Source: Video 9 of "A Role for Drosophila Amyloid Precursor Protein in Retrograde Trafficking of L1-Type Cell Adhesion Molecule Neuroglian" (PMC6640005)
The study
The authors use the giant fiber (GF) neurons of adult Drosophila to ask whether APPL, the fly homolog of Amyloid Precursor Protein, has a role in axonal transport, imaging vesicles carrying the L1-type cell adhesion molecule Neuroglian (Nrg).

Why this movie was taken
It belongs to a set (S8-S10) comparing Nrg-GFP in control GFs with GFs also expressing wild-type APPL (APPL-WT) or a secretion-deficient form lacking the secretase cleavage sites (APPL-SD), driven by R68A06-Gal4 after the terminals have formed. From the order of the legend this is probably APPL-WT, but the file is not labelled with a genotype, so this is unsure. It is a live confocal recording of GF axons in the cervical connective of an isolated nervous system, shown in greyscale. Nrg-GFP marks vesicles and also the axonal membrane. Labels put the soma at left and the synapse at right, so leftward is retrograde and rightward anterograde. Recordings were made at 1-2 frames per second; the exact rate is not given for this file. No scale bar; GF axons are about 6-8 µm wide.

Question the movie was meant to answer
How do Nrg-GFP vesicles behave in these axons, in terms of movement, direction and stationary vesicles?

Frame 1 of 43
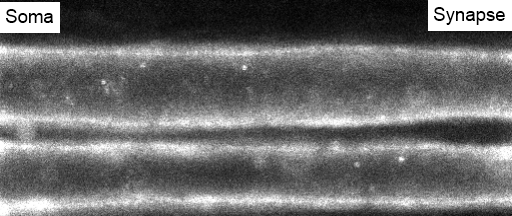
The two giant fibers run side by side through the cervical connective, carrying the fly's escape command from brain to thoracic ganglia. Each axon depends on its distant soma for most membrane protein, including Neuroglian, an L1-type adhesion molecule that spans the plasma membrane and links to the cytoskeleton through ankyrin. From other work, kinesins carry such cargo toward the synapse along microtubules, whose plus ends point away from the soma in axons, while dynein returns endocytosed or ageing protein toward the soma. APPL might influence this traffic by affecting how motors engage cargo; the movie can test whether vesicles move, which way, and how many stay parked, though its genotype is uncertain.

At this moment most of the visible Nrg-GFP lies in the axolemma, which outlines both axons as continuous bright borders, so much of the protein has already reached the surface. Inside, the axoplasm holds only a few distinct vesicles: a loose group toward the soma and a brighter one further along in one axon, and two toward the synapse in its partner. The diffuse interior signal is probably out-of-focus membrane plus dim carriers. Both axons look smooth, without swellings packed with cargo, so there is no obvious traffic jam. A single frame cannot separate moving from stationary vesicles.

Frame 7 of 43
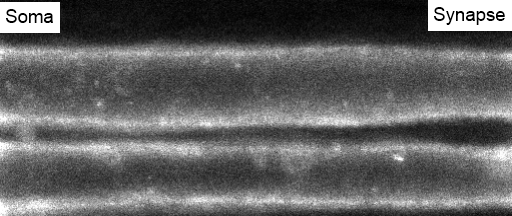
Both axons contain mobile and parked Neuroglian carriers, and every short run I can follow heads toward the soma, which suggests dynein-driven return. In the upper axon, one vesicle steps somaward and then fades, probably leaving the focal plane. Another brightens near the inner membrane and makes similar small steps, roughly half a micrometre per frame judging from axon width, a plausible pace for dynein. The brighter vesicle farther along holds its place for most of the interval, then slips slightly somaward, so a stationary vesicle can still be transport-competent. It was probably tethered, or its motors inactive or balanced.

In the lower axon, the brightest vesicle stays parked and ends brighter and elongated, either because it is starting to move or because a second carrier overlaps it; its neighbour dims out of view. Dim, fleeting carriers cannot be linked confidently, so anterograde traffic is not excluded. The axolemmal Neuroglian keeps the same outline while dimming smoothly by about a tenth, which is probably bleaching of a large surface pool rather than loss of protein.

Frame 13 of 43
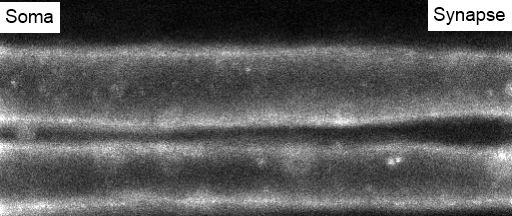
Neuroglian traffic in these axons now proves bidirectional. In the upper axon, the vesicle near the outer membrane runs synapseward by roughly 0.5 µm per frame (judged from axon width), pauses for about two frames, then steps partway back. Kinesin probably drives the run. The reversal suggests that opposing motors share this cargo, although passive recoil or a track switch could explain one backward step. The earlier all-somaward pattern therefore came from a small sample.

Nearer the soma, another carrier keeps creeping somaward and slows as it fades, probably leaving the focal plane. Vesicles newly visible at both ends of this axon have no direction yet.

In the lower axon, the elongated body resolves into two carriers. The somaward one shifts slightly, then both stay parked; they may be separate neighbours or fission products. A third, dimmer vesicle also holds position. These neighbours apparently share a holding site, yet the axon shows no local swelling.

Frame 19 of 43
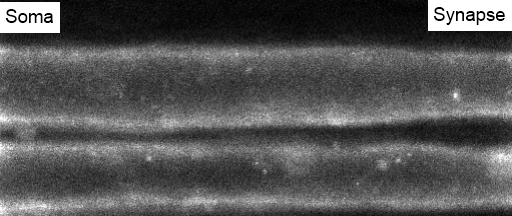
Neuroglian transport in the upper axon now includes a sustained somaward run. The vesicle entering from the synaptic end keeps moving toward the soma in every frame, covering about 5-6 µm judged from axon width. Its steps vary from roughly 0.5 to 1.3 µm per frame without reversal, which fits processive dynein slowed at times by obstacles or opposing motors. It is probably a large endosomal carrier returning membrane protein; its sharpening is most likely entry into focus rather than cargo gain. The vesicle near the outer membrane, which reversed earlier, now only jitters in place.

In the lower axon, the parked pair separates: the somaward member creeps about 1 µm toward the soma, blurring as it probably leaves focus, while its partner stays put. The two are therefore now independent carriers, and any shared tether does not hold both. Beside the dimmer parked vesicle, a newly visible one shifts slightly somaward. Directed motion here is mostly retrograde, but few carriers can be followed.

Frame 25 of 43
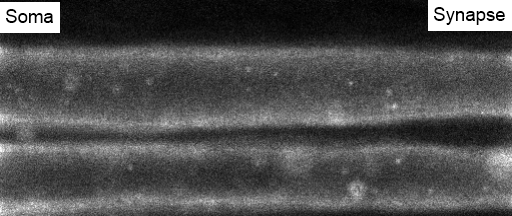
Somaward return continues in both axons, and carriers of different pace now share the upper axon. The carrier followed earlier blurs into a widening ring, probably as it leaves focus, yet advances about another 5 µm toward the soma (judged from axon width), slowing at the end. Two small, sharp puncta appear within its haze and run ahead at up to about 2 µm per frame, while the ring stays behind; they are therefore most likely separate vesicles overtaking it, not products of a split. In control giant fibers, retrograde Neuroglian vesicles also fall into slow, bright, speed-changing and fast, steadier groups (PMC5570280), perhaps because cargo types engage dynein differently. Near the soma end, several newly visible carriers also creep somaward, while the vesicle by the outer membrane still only jitters.

In the lower axon, the bright parked vesicle holds its place throughout, so its tether or motor inactivity is lasting. The carrier nearest the soma runs about 2 µm somaward, mostly in one early burst, then nearly stops. A ring-shaped carrier appears near the outer membrane and contracts while drifting slightly somaward; this is more likely a vesicle rising into focus than a shrinking endosome. No sustained synapseward run is evident.

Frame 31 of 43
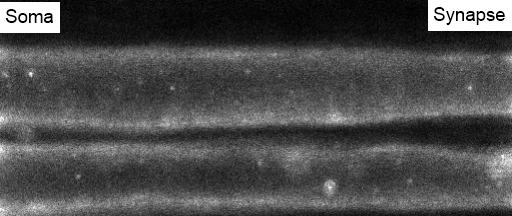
Retrograde transport still dominates, and the ring-shaped carrier in the lower axon shows one organelle switching between running and parking. It advances about 1 µm per frame toward the soma (scaled from axon width), then slows and stops after roughly 3 µm. Dynein probably drove the run before disengaging, stalling against opposing kinesin or meeting an obstacle. It brightens abruptly, supporting the earlier focus explanation, and keeps a bright centre within a ring. It could be a multivesicular late endosome, but the upper axon's carrier also became a ring as it blurred, so shape alone cannot decide.

In the upper axon, the two sharp puncta outrun this pace in one step of about 2 µm, then slow and fade, leaving the defocused carrier behind them creeping somaward at under 0.5 µm per frame. The blurred carrier nearest the soma travels another 4-5 µm somaward at uneven speed and sharpens into a point. A newly visible vesicle near the synaptic end also moves steadily somaward.

Parked vesicles persist in both axons, including the fading one by the upper axon's outer membrane, which only jitters. Moving cargo therefore passes along axons that also hold stationary carriers, without visible accumulation. No sustained anterograde run is evident.

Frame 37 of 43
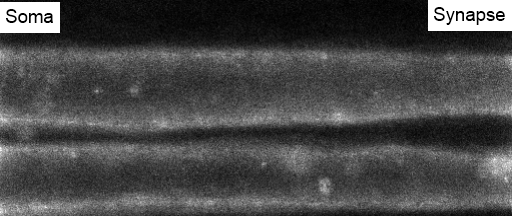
Neuroglian traffic now includes a probable fast synapseward run. In the upper axon near the soma, a carrier appears to approach the sharp vesicle, pass it and continue synapseward at about 1.8 µm per frame (scaled from axon width), before blurring; the blurred carrier then stops and drifts back somaward. Kinesin probably drives the run. The even spacing and swapped brightness favour overtaking; the alternative, two carriers shifting together, would also be synapseward. The overtaken vesicle pauses, steps about 1 µm somaward and fades.

Retrograde transport continues alongside. In the upper axon, the vesicle near the synaptic end covers about 3 µm before dimming, and one nearer the soma creeps about 4 µm. In the lower axon, a small dim carrier leaves the synaptic end at a steady 1.5 µm per frame for several frames, a pace close to that of fast retrograde vesicles in control giant fibers if frames are about a second apart (PMC5570280).

The lower axon's carrier nearest the soma crosses about 2 µm toward the membrane facing its partner, with little somaward gain. It may follow an oblique track or drift after detaching; no fusion is visible. The ring-shaped carrier stays nearly parked but changes outline and interior pattern, from a small focus shift, tumbling or overlapping carriers.

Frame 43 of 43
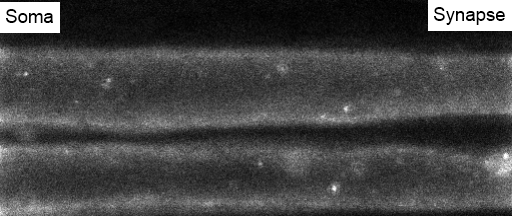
Neuroglian traffic ends clearly bidirectional, and the upper axon near the soma gives the best anterograde run so far. A carrier there runs synapseward at about 1.7-2.1 µm per frame (scaled from axon width) for three steps, probably on kinesin. It stops abruptly beside a carrier creeping somaward, and the pair stays together, perhaps through an obstacle or contact; fusion cannot be judged. A second, slower synapseward carrier covers about 2 µm in even steps; it starts close to the site of the long-parked vesicle and may be that vesicle released, though dimming breaks the link.

Somaward return still involves more carriers. A newly visible vesicle at the outer membrane, well synapseward of the long-parked site, leaves it and covers about 4 µm with uneven steps. Another from the synaptic end moves about 1.5 µm per frame, and the blurred carrier nearest the soma drifts about 3 µm somaward.

In the lower axon, the ring-shaped carrier moves about 1.4 µm synapseward, parks, then slips back, so its earlier stop did not end its transport. It also tightens into a bright point, so the earlier multivesicular reading now looks weaker than a focus effect. A dimmer vesicle nearer the soma stays parked. Without a control, none of this isolates APPL's effect.

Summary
The giant fibers ship Neuroglian between distant soma and synapse by microtubule transport, known from other work to use kinesin outward and dynein homeward. The 43 frames span roughly 20-45 s at the stated rates. Most Nrg-GFP outlines the axolemma, with sparse carriers inside. This outline dims smoothly from the first frame to about half by frame 43, probably through bleaching rather than protein loss.

Early on (frames 1-7), short somaward steps occurred beside parked vesicles. By frame 13 one upper-axon vesicle had run synapseward and partly reversed. From frames 13 to 31, somaward return dominated: one upper-axon carrier travelled about 10 µm while drifting out of focus, two faster puncta overtook it, and a ring-shaped lower-axon carrier ran about 3 µm before stopping. From frames 31 to 43, faster synapseward runs appeared in the upper axon, while retrograde traffic continued in both and the ring-shaped carrier moved briefly synapseward, then slipped back. Neither axon developed a swelling or an obvious vesicle pile-up, so sparse traffic continued past stationary cargo. Distances are scaled from axon width.

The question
The movie answers partly. Neuroglian carriers move both ways, pause and sometimes reverse, and a substantial share stays parked. More of the traceable runs are retrograde, mostly at about 0.5-1.5 µm per frame with a few steps near 2 µm. Anterograde runs are fewer: one short run in frames 7-13, a probable fast one in frames 31-37, and in frames 37-43 the clearest fast one plus a slower one. Stationary vesicles persist in both axons, including the lower axon's bright one to about frame 34, the upper axon's one by the outer membrane to about frame 34, and a dimmer lower one in frames 13-43. The retrograde excess need not reflect APPL: in control giant fibers only about 31% of visible Nrg-GFP vesicles moved anterogradely, and many outbound ones are too faint to see (PMC5570280). A companion recording labelled Nrg-GFP, probably the control, also shows mostly somaward tracks and appears to hold more vesicles, but with uncertain genotypes and one recording each, this movie cannot show what APPL does.

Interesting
First, some vesicles seem to occupy lasting holding sites, such as the dim lower-axon vesicle and the one by the upper axon's outer membrane. Local tethers or microtubule ends could hold them. Parking is fairly certain, the cause is not. Imaging microtubules together with Nrg-GFP, and mapping whether successive vesicles stop at the same places, would test this.

Second, the two fast synapseward runs late on (about 1.7-2.1 µm per frame) outpaced most somaward ones, and somaward carriers themselves split into slow, bright ones and small, fast ones. This fits control giant fibers, where most outbound vesicles move at 1.6-2 µm/s and retrograde ones form a slow, bright and a fast group (PMC5570280); it also suggests a rate near one frame per second here. The classes may use differently regulated motors or carrier types. My confidence is moderate because few runs were seen. Kymographs from many axons with a known frame rate, then kinesin or dynein knockdown, would test it.

Third, diffuse Neuroglian patches persist along the lower axon, beside its inner membrane and near the synaptic end. They could be ankyrin-anchored domains, glial contacts or out-of-focus membrane folds, and the one near the synaptic end also contains a few shifting puncta. Their persistence is clear, their identity is not. Z-stacks, ankyrin co-labelling and photobleaching recovery would distinguish these.

